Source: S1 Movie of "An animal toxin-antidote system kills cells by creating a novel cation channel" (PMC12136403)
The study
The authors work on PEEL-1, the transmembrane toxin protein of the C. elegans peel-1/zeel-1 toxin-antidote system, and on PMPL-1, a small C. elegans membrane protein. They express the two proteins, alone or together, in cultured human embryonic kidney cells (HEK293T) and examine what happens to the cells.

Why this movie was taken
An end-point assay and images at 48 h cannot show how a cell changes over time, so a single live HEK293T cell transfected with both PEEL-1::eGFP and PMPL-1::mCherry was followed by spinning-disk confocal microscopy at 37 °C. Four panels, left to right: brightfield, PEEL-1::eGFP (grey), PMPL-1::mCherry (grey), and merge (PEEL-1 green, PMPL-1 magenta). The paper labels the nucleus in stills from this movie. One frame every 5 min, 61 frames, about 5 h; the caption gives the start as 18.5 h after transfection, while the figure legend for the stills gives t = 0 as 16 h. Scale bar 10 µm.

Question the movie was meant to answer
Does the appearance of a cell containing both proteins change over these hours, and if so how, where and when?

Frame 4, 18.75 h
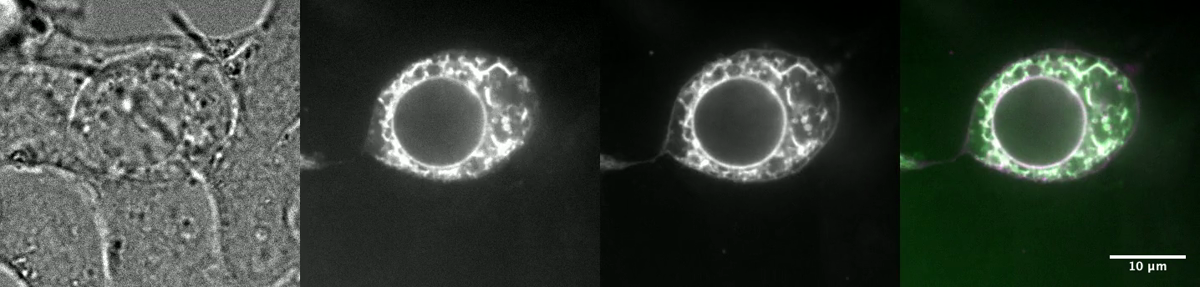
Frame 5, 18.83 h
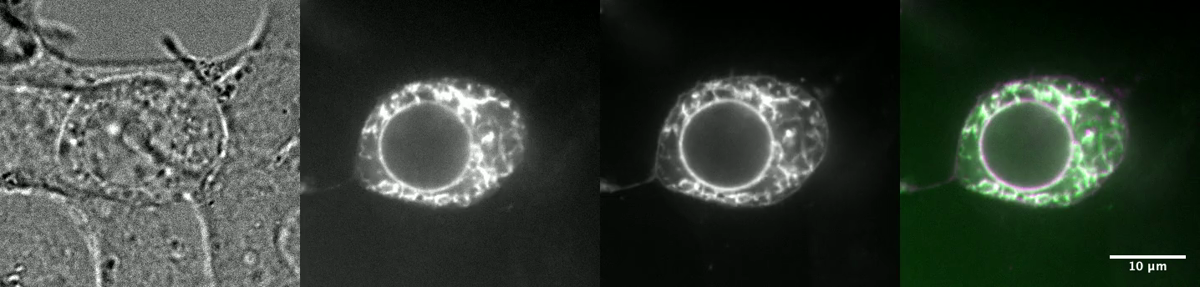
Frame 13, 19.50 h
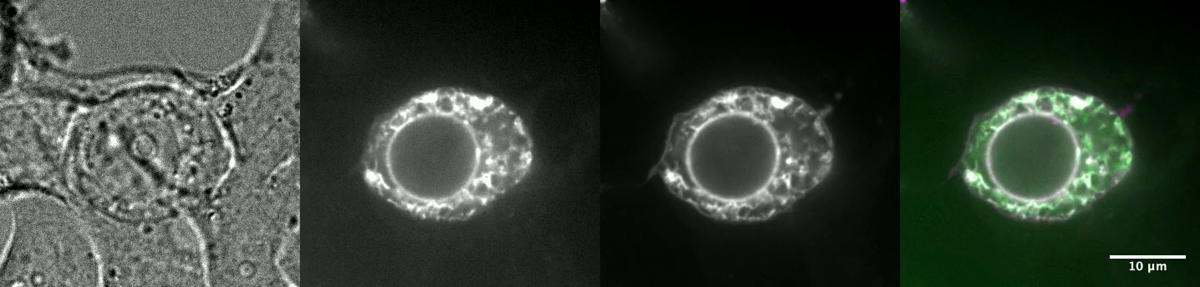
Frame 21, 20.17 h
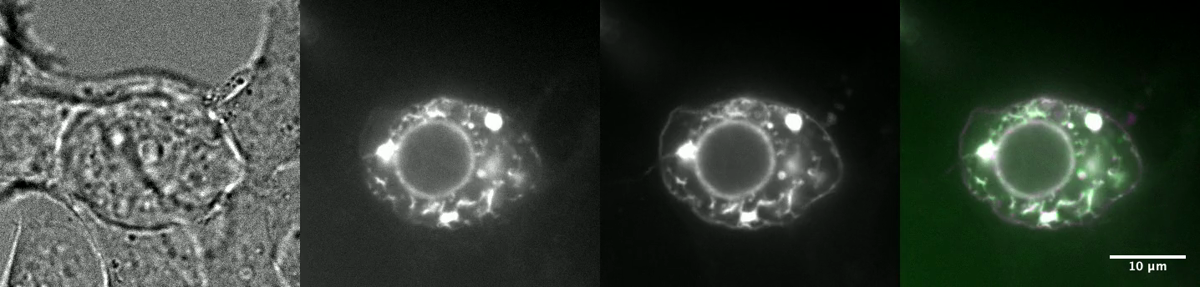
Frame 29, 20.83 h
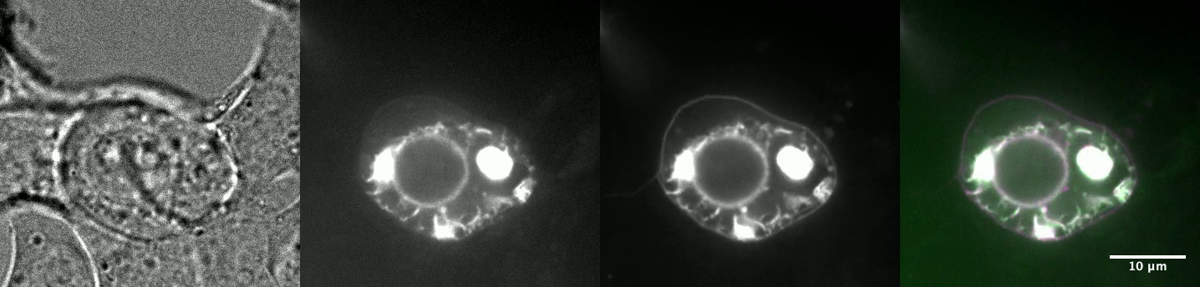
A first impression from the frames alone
Nuclear section drops in about 15 min, just as the ER condenses and the first large blebs appear, and never recovers. Seen: the nuclear section is about 11.3 µm at 19.92 h, clearly smaller at 20.00 h and about 9.3 µm at 20.17 h, then stays near 9-10 µm to the end. The cell outline barely changes. The same interval has a pair of PMPL-1-lined blebs and loss of the ER network. If the change were the same in all directions, volume would fall by roughly 40-45%, but one plane cannot show that. Known: simple hypotonic swelling normally enlarges nuclei, so shrinkage beside a bulging, ER-poor periphery would not fit it. Inference: the nucleus may lose water through changed ion or colloid balance, or it may become taller as the cell rounds. The rim looks hazier afterwards, as expected for an off-equator cut, so a lasting plane change is a real rival.

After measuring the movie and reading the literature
Swollen nucleus suddenly narrows in toxin-expressing cell
In the one human cell filmed making both worm proteins, an already swollen nucleus narrowed by about 16% in 15-20 minutes while the main cell outline stayed much the same, but one optical slice cannot show whether it lost volume or became taller.

This is one event in one cell. In that cell the nucleus does look abruptly smaller. The PMPL-1 rim is about 12.1 µm across for the first hour, rises to 12.6 µm at 19.6-19.75 h, then reads 12.1, 11.0, 10.6 and 10.2 µm in four successive frames (19.92-20.17 h), and averages 10.4 µm to the end. PEEL-1 gives the same curve. The main cell outline changes little, though how little depends on threshold. The first reader's sizes were low, and blebbing began 15-25 minutes before the step.

The test that matters most, nuclear height, cannot be run on one plane. A second test also goes against simple shrinkage: brightfield texture inside the nuclear outline mostly kept its spacing while the rim narrowed. A control with imposed shrinkage was recovered accurately, so the result cannot be dismissed, though the features may sit above or below the nucleus.

A sliding optical slice is the obvious artefact. Brightfield does not section the cell in the same way, and its nuclear edge grew from 6.1 to 6.6 µm radius, then fell to 5.7 µm at the same time, in four of four quadrants and with the centre displaced. Neighbours stayed sharp. The rim did blur and dim, but blurred less than simulated. A plane shift probably contributes but is unlikely to be the whole step.

The missing context is Fig 3C. At 16 h this nucleus appears much smaller, and by the first movie frame it is already 12 µm. The step is thus a partial reversal of earlier swelling, so it is less paradoxical than the first reader proposed. Cause is untested. The nucleus may have rounded up and become taller, which the interior spacing favours, or lost water as tension fell. In RPE1 cells, detachment lowers nuclear volume with little cytoplasmic change, and nuclear size generally follows macromolecule balance. Envelope rupture is possible but nothing here reports leakage.

The paper describes initial nuclear swelling, then protrusions. Fig 3C shows the smaller nucleus without comment. S7 Fig shows another nucleus shrinking only after membrane rupture, and a second where the slice misleads. Fig 2, S6 and S12 add no nuclear time course.

I keep lateral narrowing in 1 of 1 cell (0.85), and put volume loss of a fifth or more at 0.4. It is a single new case of known nuclear behaviour.

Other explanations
(1) Nucleus becomes taller at constant volume as the cell rounds, 0.4. For: lateral fall in fluorescence and brightfield; interior spacing does not follow the envelope; cell edges look steeper later in brightfield. Against: needs about 1.4-fold more height, so a rather flat start; height unseen.
(2) Plane change alone, 0.12; as a part of the effect, likely. For: rim half-width 0.50 to 0.57-0.60 µm, rim peak 177 to 154, brightfield-minus-rim gap from about 0.2-0.35 to 0.5 µm, unchanged interior spacing. In S7 Fig's lower cell the rim goes from about 9.6 to 12.1 µm by eye while the brightfield outline goes only from about 12 to 13. Against: brightfield edge moves; stage focus flat; a simulated off-equator cut adds +0.15 to +0.85 µm half-width, measured +0.07 to +0.10, with assumed axial blur. The simulated peak loss (0.51-0.91) does include the observed dimming, so peak height does not exclude it.
(3) Nuclear-envelope rupture or leak, 0.12. For: maximum just before, fast, no recovery, axis ratio 1.03 to 1.09. Against: no soluble marker, no gap or herniation seen; authors say the nucleus stays intact.
(4) Plasma-membrane lysis as in S7 Fig's upper cell, 0.05. Against: outline and blebs persist 3.5 h after the step.
These overlap, so the probabilities need not sum to one.

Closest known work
Nearest: PMC10850064 (opened, passages): on detachment of RPE1 cells nuclear volume and envelope force fall with no considerable change in cytoplasmic volume. Same: nucleus shrinks while the rest does not. Differs: no toxin or blebbing, 23 cells, volume measured. What is left as new: the timing, in one toxin-expressing cell, of a lateral narrowing after swelling and beside large blebs. PMC9410708 (opened, passages): yeast nuclei act as ideal osmometers, size set by macromolecule balance; no toxin. PMC7750460 (opened, no match for nuclear terms): hypotonic swelling and blebs. PMC12356907 (abstract only): pressure balance across the envelope. Ten searches found no sudden nuclear narrowing at onset of channel-driven blebbing; openly licensed papers only.

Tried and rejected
Duplicate or spliced frames: none near-identical. Stage refocus: neighbour sharpness flat; debris sharpness varied too much to serve as a control, 59-119 in f16-21. Centre error in the brightfield edge: rejected by jitter and quadrants. Interior texture: did not support isotropic contraction, and the positive control passed. S7 Fig lower cell as a repeat: rejected, its rim change is largely unmatched in brightfield.

